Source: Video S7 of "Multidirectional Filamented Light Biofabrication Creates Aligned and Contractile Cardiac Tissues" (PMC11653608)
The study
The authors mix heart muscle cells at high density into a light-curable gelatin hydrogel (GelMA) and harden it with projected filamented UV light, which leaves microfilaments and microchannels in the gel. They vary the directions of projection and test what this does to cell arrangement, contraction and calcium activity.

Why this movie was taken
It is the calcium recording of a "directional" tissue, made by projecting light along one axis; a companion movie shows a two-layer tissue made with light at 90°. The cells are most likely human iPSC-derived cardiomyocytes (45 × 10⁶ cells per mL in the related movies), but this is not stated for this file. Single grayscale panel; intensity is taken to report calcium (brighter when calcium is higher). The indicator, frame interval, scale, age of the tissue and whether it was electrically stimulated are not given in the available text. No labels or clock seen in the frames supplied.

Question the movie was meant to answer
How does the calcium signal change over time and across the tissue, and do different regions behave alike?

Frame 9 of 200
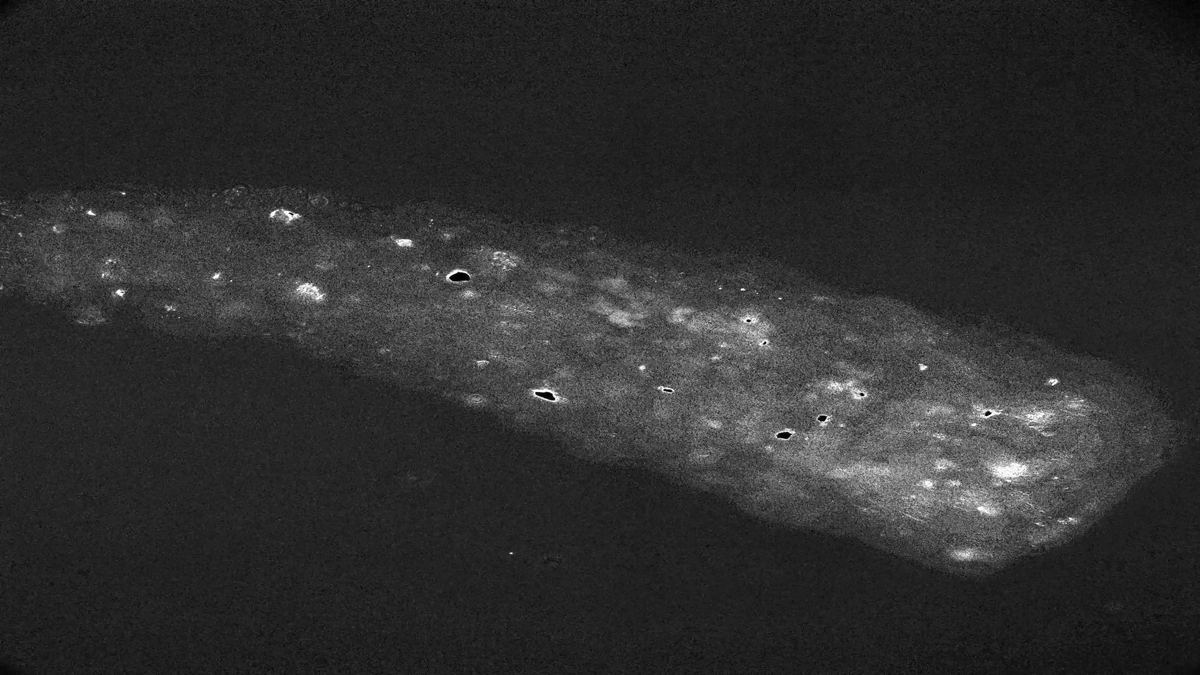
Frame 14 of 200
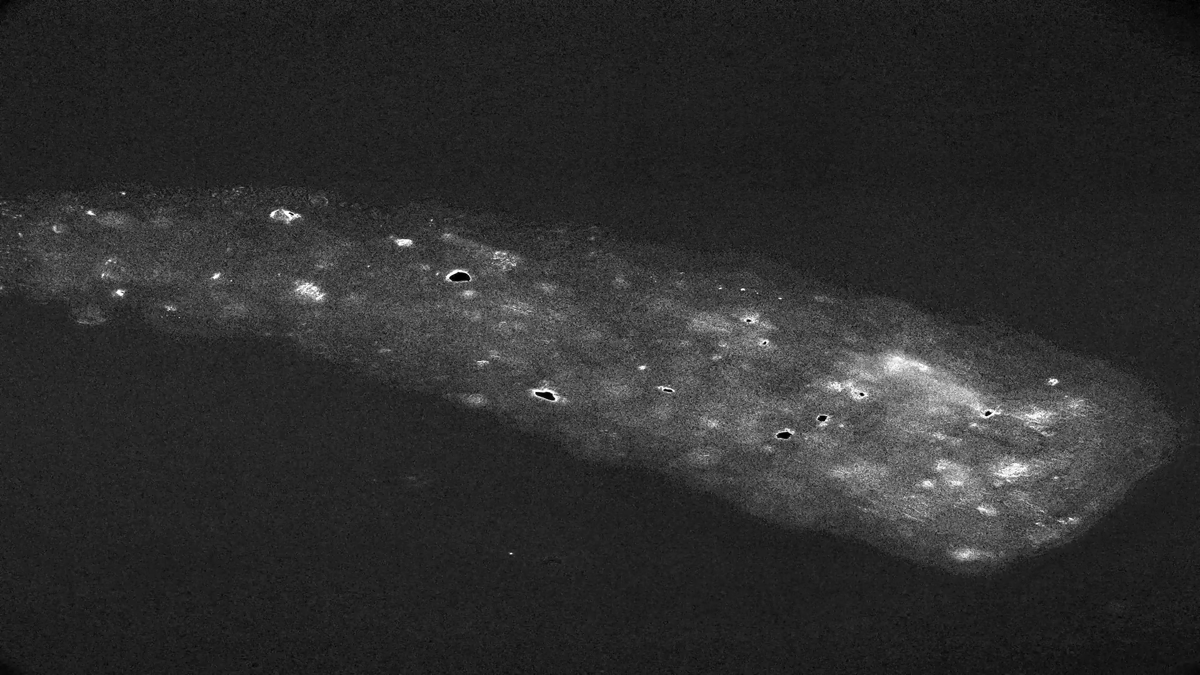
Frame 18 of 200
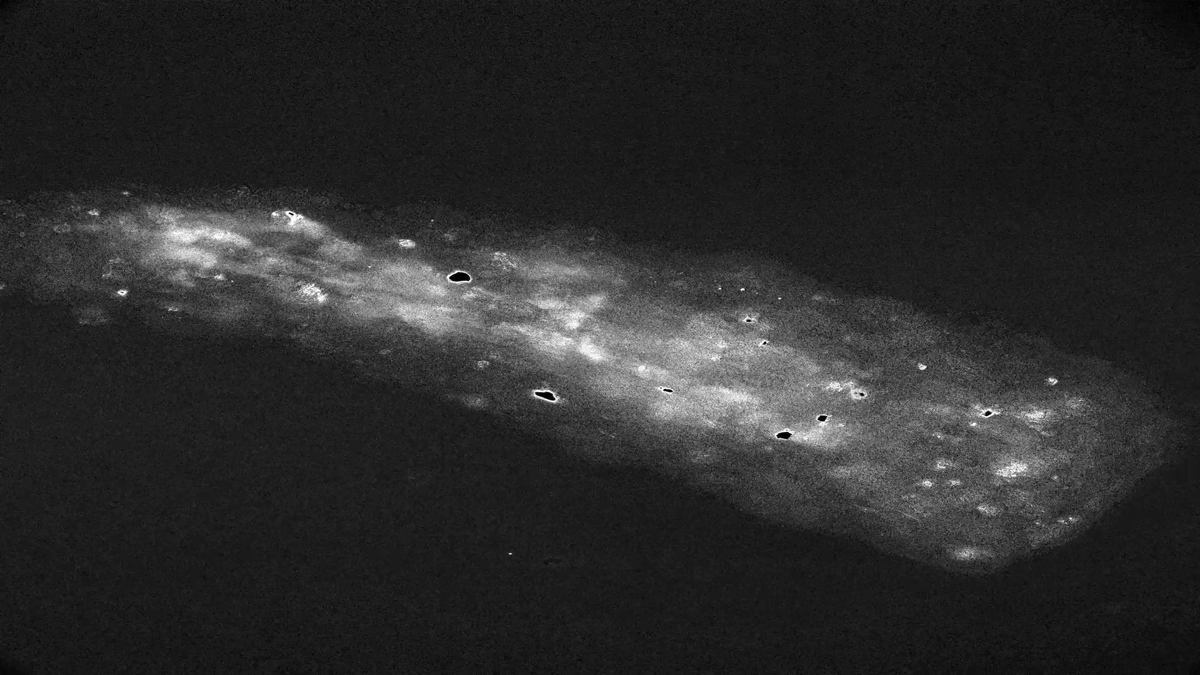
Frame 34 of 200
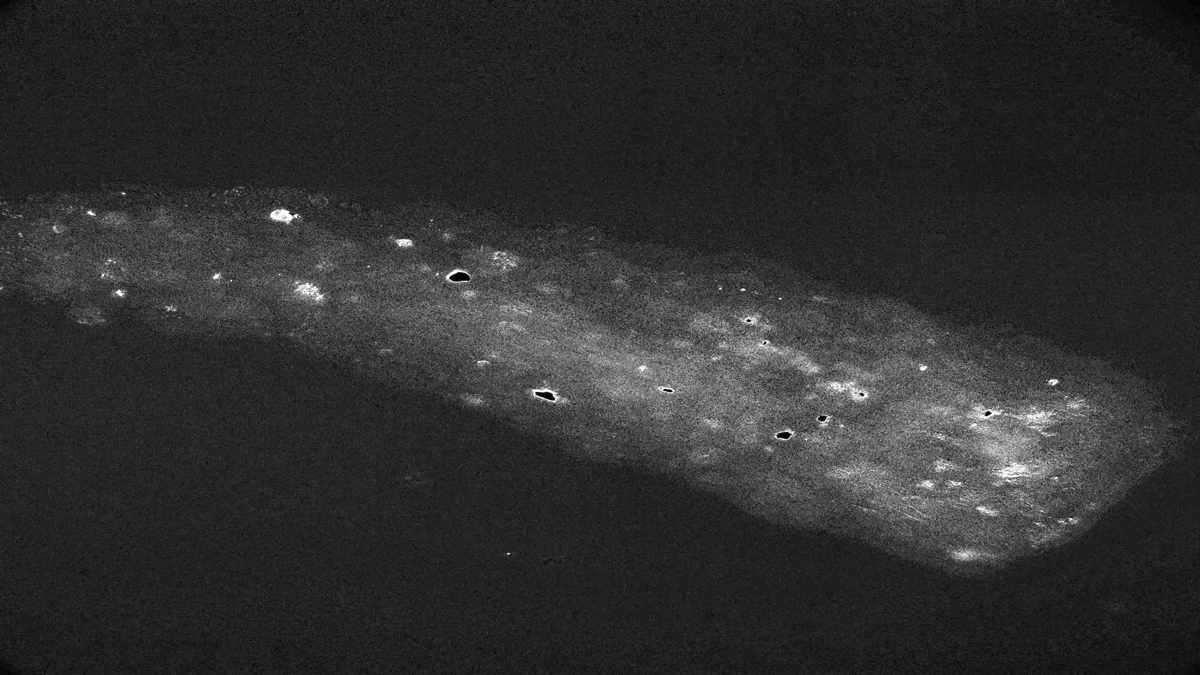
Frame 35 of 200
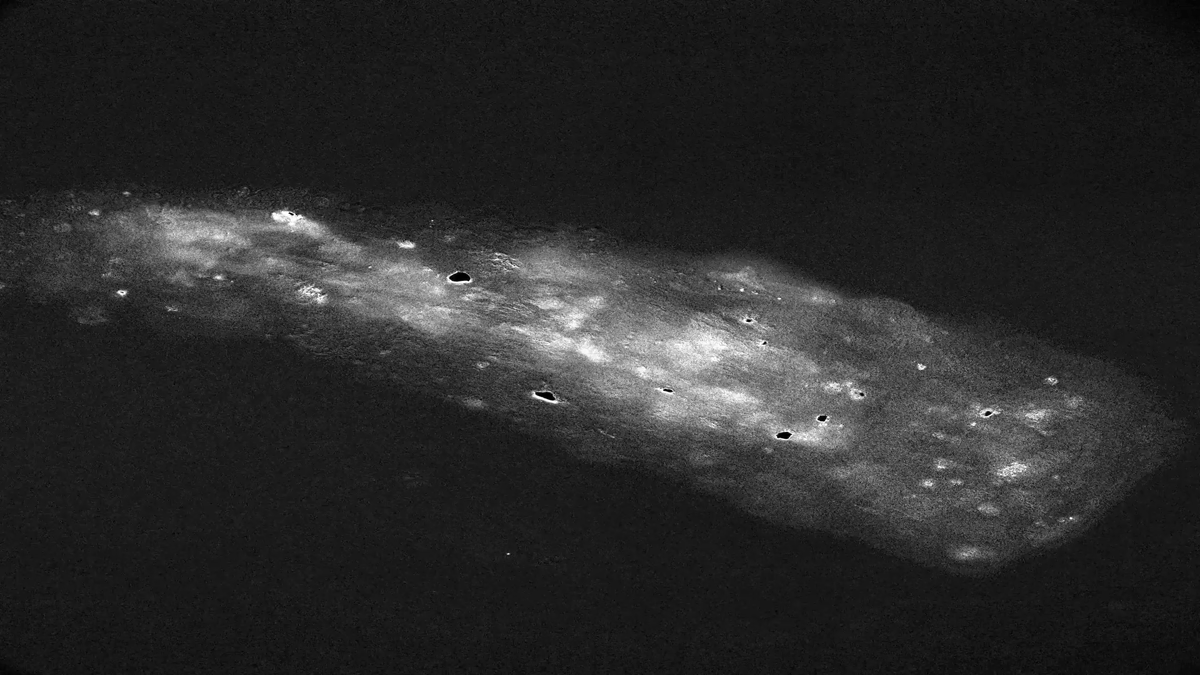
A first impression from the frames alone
A self-paced cell stretch keeps a faster beat beside the core, like a protected (parasystolic) focus. Seen: the stretch fires at about 7, 21-22, 36, 50-51, 65, 80, 94, 109, 124, 139, 153, 168, 182 and 197, or every 14.6 frames, while the core repeats every 16.8. Its intervals stay at 14-15 frames even when it coincides with the core (36 and 153), so neither rhythm shows a reset at frame resolution. Known: excitable cells joined by working gap junctions normally let the faster group capture the slower one. Inference: excitation seems blocked both into and out of the stretch, as in clinical parasystole. This would be a spontaneous in-dish model of a protected focus, and one shared pacing signal cannot explain both rates.

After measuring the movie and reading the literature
Six heart-cell patches beat off the core's rhythm
In one printed heart tissue a strip of cells keeps its own faster beat beside the main tissue (14 of 14 expected beats), but it is only one of six patches with clearly different rates, which fits the authors' own suggestion that some cells never connected.

What cannot be tested here comes first: whether the strip touches the core, whether gap junctions cross the boundary, and how either side responds to pacing. The movie shows rhythms, not their cause.

The rhythm the reader described is real. After correcting for frame-by-frame brightness scaling and removing core light, the strip fires in 14 of 14 expected slots, every 14.62 frames. The core repeats every 16.94. Tissue displacement peaks at core beats and is nearly flat at isolated strip beats, so this is not movement.

Neither rhythm measurably shifts the other: 0.08 frame in one direction over 11 intervals and 0.17 in the other over 10. The locking measure gives 1.00 for the top margin, which follows the core, and 0.18 for the strip. A shift of 0.7 frame would have been found with 82% power; one of 0.3 would usually be missed. Against a perfect clock, one beat came late and the interval scatter exceeds what sampling explains.

The interpretation shrinks because the strip is not alone. Of nine candidate groups, six, the strip included, have periods clearly unlike the core's, from 14.5 to 17.8 frames; one of the six is a mixed signal. Three lie too close to the core's period to judge. No pair among the nine showed phase dependence in 72 ordered tests, but most of those tests are weak, and two of the fast groups may not be distinct. In the companion calcium movie, whose tissue beats every 6.6 frames, ten small patches beat more slowly; two may follow every second beat. None appear off tissue or after shuffling.

Several separate rates with no detected exchange is what unconnected cells would give. Parasystole, by established knowledge, needs impulses that sometimes leave the focus; none was seen. Complete block and no connection look identical here, so the reader's premise of working junctions is untested. The tissues in the paper do stain for GJA1, which keeps block in connected tissue possible.

One caution: at the supplement's rate of about 17 frames per second the core would beat near 1 Hz, the paper's pacing rate elsewhere, and the text says 'paced'. No stimulation is stated for calcium imaging, so this is open.

The source paper already reports asynchronous cells in these movies and suggests missing contact; the figures opened show no calcium traces. Independent beating before contact is known, as are phase responses of stem-cell heart spheroids. What remains new is the count and the rates in one tissue, plus one two-way phase test. I commit to unconnected patches, about 80%, as inference.

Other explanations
(Approximate chances; the paced-core rival is compatible with the main reading.)
(1) Protected (parasystolic) focus in truly connected tissue with two-way block: about 8%. For: steady clock, no reset. Against: no extra core beat follows a stretch beat, so exit is never seen; at least 5 other groups do the same. Total block cannot be told from no connection in this movie.
(2) Core paced at 1 Hz with patches uncaptured: about 20% as an add-on. For: about 17 fps makes 16.94 frames about 1.0 s; the paper paces at 1 Hz in contractility tests and writes 'paced' here. Against: S8 repeats at 6.6 frames, the last core interval is 16.1, Text S8 mentions no stimulation. The frame interval of this file is not confirmed.
(3) Weak coupling with modulation under 0.7 frame: about 10%, not excluded.
(4) Motion, display gain or core light: under 2%.
(5) Separate tissue piece at another depth: about 5%. The stretch lies inside the outline, and the region moves at core beats; depth untested.

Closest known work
Nearest: the source paper PMC11653608 (passages and figures opened). Same movie, same asynchrony, same proposed cause. New here: rates, 6 of 9 groups counted, and a two-way phase test for one pair.
PMC12900431 (passages opened): phase-response curves of hiPSC-CM spheroids applied to parasystole; same concept and cell type, but optogenetic pulses and patient models, no patches in a gel.
PMC517946 (passages opened): adjacent rat cardiomyocytes beat independently, then synchronise within 90 min of contact; single cells and small sets in agarose.
PMC8178324 (passages opened): joined cardiomyocyte clusters synchronise at a longer interval and recover after separation; there they are coupled, here no exchange is seen.
PMC12666964, PMC12399124 (search results only): clinical parasystole defined by entrance block.

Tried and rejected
Rejected: motion, display gain and core light as sources; the stretch as the only fast or separate group; strictly constant 14-15 frame intervals. Withdrawn from my first draft: 'roughly eight to ten' independent groups, because only 6 of 9 pass when onsets are found automatically, and one of those 6 (16.02 frames) is a mixed signal with 9 extra peaks; and 'mutually independent', because most pair tests are underpowered. The 16.80-frame group leads the core by 5-7 frames (R = 0.97) but its period differs by only 3.4 SE, so locking cannot be judged. Two of the 10 S8 patches lie near twice the bulk period and may be 2:1 followers. An earlier peak list gave false mean periods for mixed components (21.25 and 12.60).

